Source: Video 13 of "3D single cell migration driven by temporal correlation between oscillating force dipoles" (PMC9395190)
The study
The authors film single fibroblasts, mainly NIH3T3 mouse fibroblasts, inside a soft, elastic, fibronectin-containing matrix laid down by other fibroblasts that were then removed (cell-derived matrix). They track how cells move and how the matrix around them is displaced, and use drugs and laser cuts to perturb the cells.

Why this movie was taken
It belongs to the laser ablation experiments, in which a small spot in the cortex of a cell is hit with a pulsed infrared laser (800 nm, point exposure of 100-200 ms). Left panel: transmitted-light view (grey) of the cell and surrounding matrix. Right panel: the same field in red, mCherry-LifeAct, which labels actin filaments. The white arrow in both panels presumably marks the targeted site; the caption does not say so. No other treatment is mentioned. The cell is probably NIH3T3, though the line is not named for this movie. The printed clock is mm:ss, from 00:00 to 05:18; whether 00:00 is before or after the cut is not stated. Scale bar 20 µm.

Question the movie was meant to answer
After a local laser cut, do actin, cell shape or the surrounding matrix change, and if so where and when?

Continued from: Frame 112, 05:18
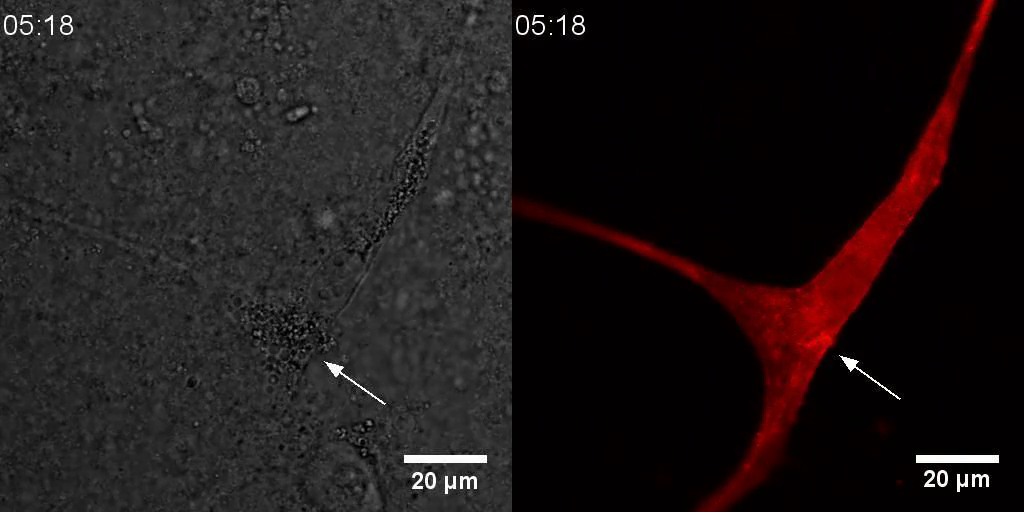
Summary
The fibroblast hangs between three arms anchored in matrix, and its inward-curving edges suggest a contractile cortex under tension. The cut probably fell at 00:05–00:06, when LifeAct patches at the arrowed flank vanished within about a second and a small notch formed. The matrix beside all three arms then sprang away from the body, by up to about 1 µm at 00:23, so the cut lowered the whole cell's pull. A granule-filled knob at the wound moved about 2 µm outward and later drew back. By 00:28–00:33 actin appeared along the edge about 24 µm away and the matrix reversed. Actin gathered at the wound, peaking near 01:38, while matrix was drawn inward past its starting position, beside the lower arm first (maximum near 01:33) and the left arm later (maximum near 03:00–03:18). Wound actin then thinned, rose weakly around 03:48, and shrank to a short band by 05:18. All arms stayed attached.

In other mammalian cells, laser wounding triggers calcium-driven loss and return of cortical actin within minutes (PMC5140269), and wound actin and RhoA activity rise without myosin enrichment (PMC6636100). In fibroblasts, local RhoA activation raises pull at distant adhesions (PMC5477492). Similar signals probably acted here, but neither they nor resealing were visible. Depth shifts may have exaggerated some LifeAct changes.

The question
Yes, all three change. Actin is lost from the arrowed flank at once, accumulates there from about 00:38, is densest near 01:38, and is a remnant by 05:18. Cell shape changes by micrometres: a notch by 00:10, a knob pushed out by 00:23, a thinner lower-arm root by 01:13, a waist in the upper arm from 01:33 to 02:33, and a body shifted about 1.5 µm toward the injured side by the end. The matrix moves in two phases, first outward along every arm until 00:23–00:28, then inward, with each arm on its own schedule. By 05:18 the left arm's matrix is still held in and the lower arm's lies outward of its start. Stillness before 00:05 and motion directed along the arms argue against drift. The cut's timing is inferred, though a companion movie marks its ablation at 00:06. With one cell and no sham exposure, the movie cannot prove that the cut caused every later change.

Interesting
1. A small cut relaxed the matrix along all three arms within seconds, and pull returned beyond its earlier level about a minute later. I am confident of the motion, less of its cause: severed tension and calcium-driven loss of cortical actin could both release the cell. Cuts with and without external calcium, with myosin inhibition and sham exposures, would separate them.

2. Actin appeared at the edge about 24 µm from the wound before the main build-up, and its brightest point then moved toward the wound at about 0.2 µm per second. Myosin-driven cortical flow, or disassembly behind and assembly ahead, could explain this. Confidence in the movement is fair. Photoactivated actin or speckle imaging, with myosin imaged alongside, would tell them apart.

3. Wound actin rose again weakly around 03:48 and formed a rim around a LifeAct-poor hole, clearest at 04:08, without renewed pull on the matrix. The cell may be coating a vacuole or membrane taken in during repair. Confidence is low, because a similar hole existed before the cut and focus jumped near 03:23–03:28. Volumetric imaging with a membrane dye or fluid-phase dextran, added before or after cutting, would test it.

